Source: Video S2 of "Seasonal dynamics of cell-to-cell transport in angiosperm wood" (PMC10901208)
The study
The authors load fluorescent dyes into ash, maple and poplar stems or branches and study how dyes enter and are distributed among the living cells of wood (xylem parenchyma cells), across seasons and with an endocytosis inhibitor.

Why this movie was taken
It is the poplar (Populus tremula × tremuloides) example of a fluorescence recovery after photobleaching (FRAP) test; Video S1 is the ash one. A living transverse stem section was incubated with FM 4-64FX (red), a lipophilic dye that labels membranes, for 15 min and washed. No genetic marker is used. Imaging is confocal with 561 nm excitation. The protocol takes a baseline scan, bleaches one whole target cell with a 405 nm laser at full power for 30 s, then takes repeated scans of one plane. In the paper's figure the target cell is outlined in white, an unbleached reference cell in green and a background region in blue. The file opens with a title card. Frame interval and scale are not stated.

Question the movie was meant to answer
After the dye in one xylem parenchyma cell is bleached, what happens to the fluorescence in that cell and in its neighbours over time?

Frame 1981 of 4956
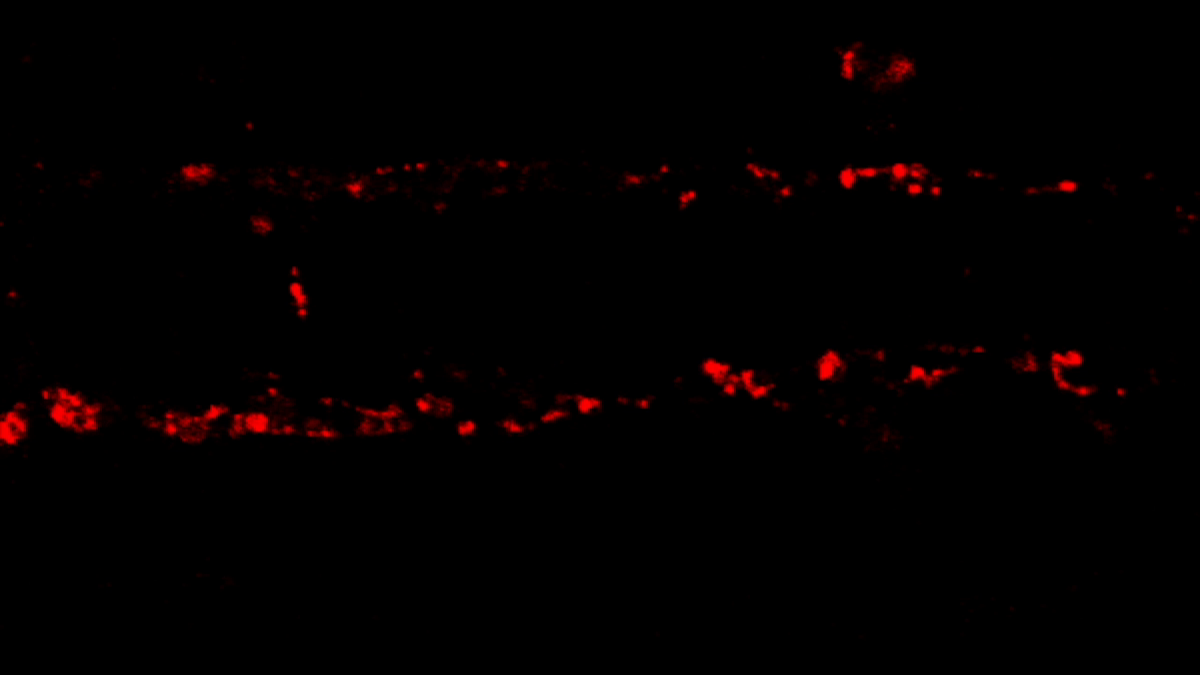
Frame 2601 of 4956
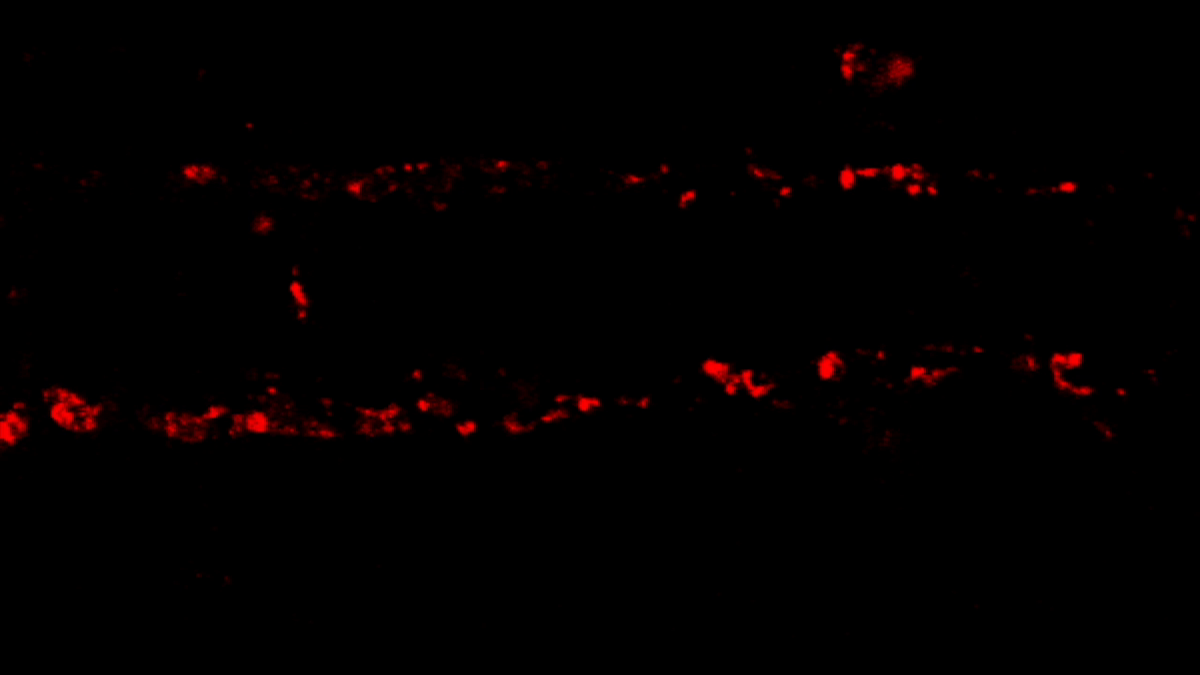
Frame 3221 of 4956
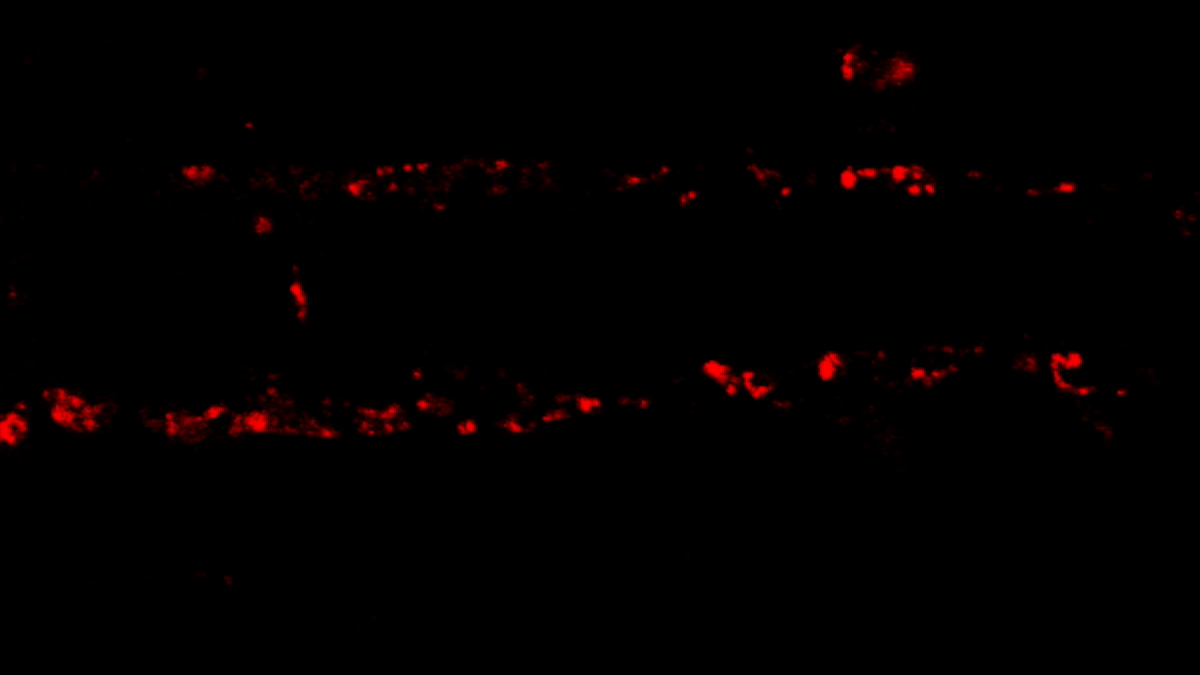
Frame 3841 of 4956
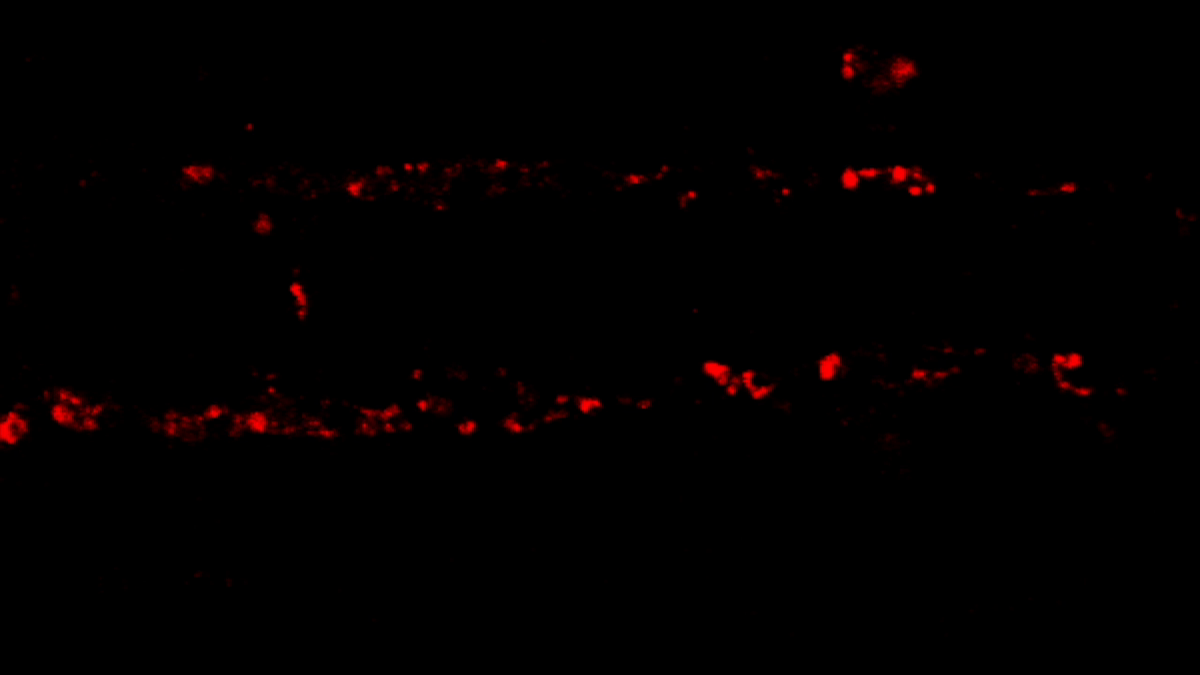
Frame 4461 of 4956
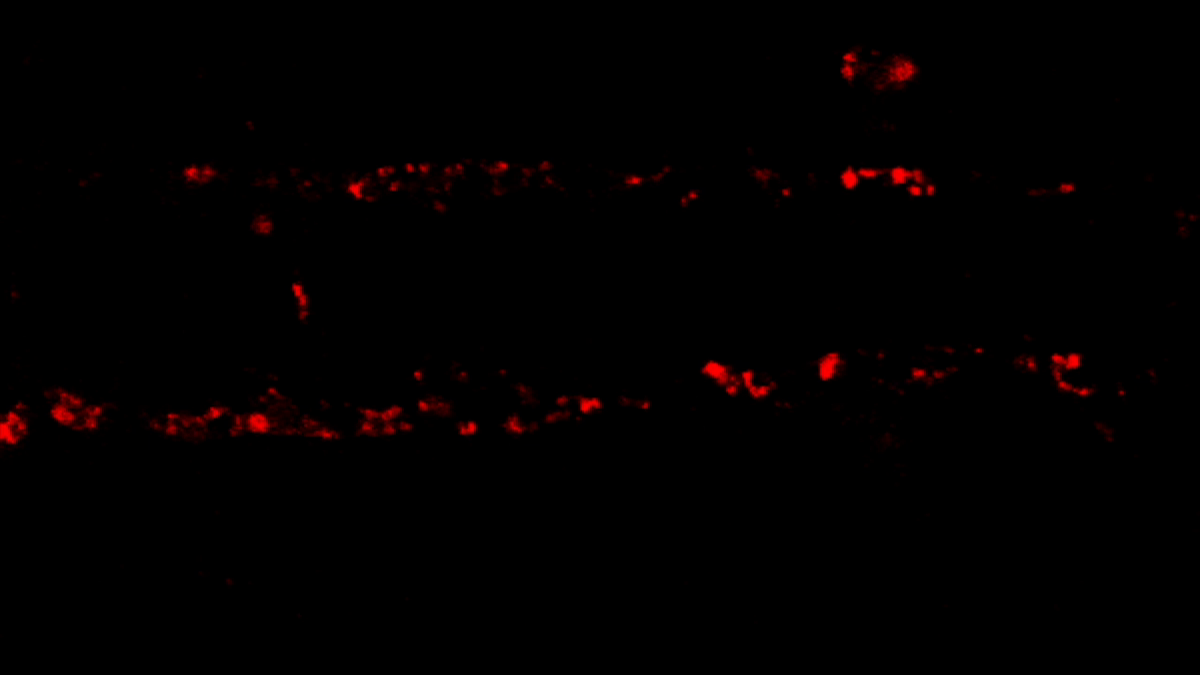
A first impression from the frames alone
Dispersed dye signal appears inside an unbleached ray cell while the rest of that ray fades. Seen: at frames 425-1132 the space beside the brightest clump is almost dark, bounded by a thin stained strand along the wall. A faint speckled haze is detectable there from about frames 1556-1839, is clear by 2122 and persists to 4951, while the wall-side strand becomes less distinct. Most of the ray fades over the same scans. The notes treat this ray as a passively bleaching reference, but here dye seems to redistribute. Inference: FM 4-64FX may be leaving clumps or plasma membrane for the tonoplast, ER or dispersed endosomes, which is established for FM dyes over time in other plant cells. Light-induced membrane damage, or a small local focus change, could look similar. If real, signal can rise in a cell without a bleach, so the target's gain may be partly the same ongoing internalisation, and this ray is not a neutral reference.

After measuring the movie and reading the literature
A round compartment lights up in reference cell
In one poplar wood cell that was not bleached, and that the authors appear to have used as their brightness reference, a dark round patch about 5 micrometres wide filled with red dye signal partway through the recording while most of its row of cells faded.

The count is one: one disc, in one unbleached cell, in one of two movies. Its cause and identity are untested, since there is no z-stack, marker or viability stain.

The signal itself is clear. Beside the brightest clump, the red level sits near 8 grey levels, climbs from about frame 1200-1300 to 25 and then slowly fades, while the ray loses nearly half its signal. Among 21,577 overlapping dark window positions in the same ray none gains more than 6.7; this place gains 22.3. Of eight rising areas outside the bleached cell only this one began near black. The bleached cell's own recovery is picked up by the same kind of measure.

It is a filled disc about 24 pixels wide, roughly 5 micrometres, rather than a dispersed haze. On its clean side the radius is 13.5 pixels at about half brightness and 13.4 at plateau. A simulated sphere drifting into focus would have grown from about 7 to 12 pixels. Sharpness elsewhere shows no step at onset. I therefore favour signal entering a body that was already there, at about 55%.

Several results go against that. No source is visible: the rest of the cell fades no faster than other regions. The left neighbour does lose extra signal, but no link was tested. Filling runs from upper right to lower left, away from what spread from the clump would give. A flat body tilting into the plane would fit both facts. Another body in the top cell grows as it brightens. The ash movie has at least six unbleached dark places that brighten even more, with moving and enlarging bodies where I looked closely. Movement into focus stays at about one third.

Landmarks place the disc inside the reference region of Fig. 4D; the passages read and supplementary Figs S7 and S9 do not mention or show the change. The first reader is right that the reference is not perfectly steady, but the disc makes recovery look slightly smaller, 4.49-fold instead of 4.68-fold. General fading of the reference, 26.5 to 17.2, matters more: raw target signal rises about 2.9-fold. The poplar panel labels also disagree with the caption.

The nearest opened paper shows FM4-64 on the tonoplast and a different dye in nuclei of dead cells. What remains new is one time-resolved case in wood. A z-stack with a nuclear and a viability stain would decide it.

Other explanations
1) A flat or tilted dyed body moving locally into the focal plane: about 33%. For: no visible source; the top-to-bottom order; local decorrelation creeps from about 0.0037 to 0.005 during filling; slow y drift (0.7 px local, 1.05 px whole field); a body in the top cell grows from 249 to 498 px above threshold as it brightens, though brightening alone also enlarges a thresholded area; S1 moves or defocuses strongly. Against: constant radius excludes a simple sphere, not a flat body. 2) Dispersed endosomes or ER gathering there: about 10%. Single scans look speckled and early filling is uneven (CV 0.42 at frames 1200-1400), but plateau CV falls to about 0.07-0.13. 3) Display or compression artefact: about 2%; background stays at 0.03-0.04 and the only two large frame differences are the title and overlay transitions. The idea that the disc inflates the target's gain is not supported: excluding it raises the target/reference fold from 4.49 to 4.68. Whether ongoing internalisation adds to the target's own gain is untested.

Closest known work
Nearest opened: PMC4802709 (passages read): in rice sheath cells FM4-64 applied for 2 h marks plasma membrane and tonoplast, and propidium iodide stains nuclei of dead cells. Same: late FM label on an internal membrane; damage-linked staining of a round body. Differs: nuclear stain is another dye, and no FM filling of a disc over time appears in the passages. What is left as new: one time-resolved case of FM 4-64FX signal filling a round body in an unbleached wood cell used as a FRAP reference. Also opened in passages: PMC10901208 (source; recovery only); PMC8211606 (Chara; FM dyes reach punctate organelles in minutes, and strong laser light is used to damage plasma membrane); PMC6538584 (hair cells; FM traffic toward nucleus and ER). Only abstract openings seen: PMC6901504, PMC8187924, PMC4865818. Search covers open papers' titles and abstracts only, so absence is weak evidence.

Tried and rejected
Lateral drift as cause (about 0.7 px locally); whole-field focus jump at onset (not seen); relative-only rise; chance among dark windows in this ray; simple sphere drifting into focus (simulation); inflation of recovery ratio (opposite sign, about 4%). Withdrawn from my first version: 'over 10% of the recording' (it is about 18%); 'clump and wall explain a quarter' as a firm figure (it depends on the chosen fading factor, and the rest of the cell as a whole shows no excess loss); S1 as a clean negative. Not resolved: a bright disc before bleaching. Red-minus-green in the box is 15.7 in the annotated baseline overlay, above the 8.7 after bleaching, but scaling differs and the picture shows no filled disc.

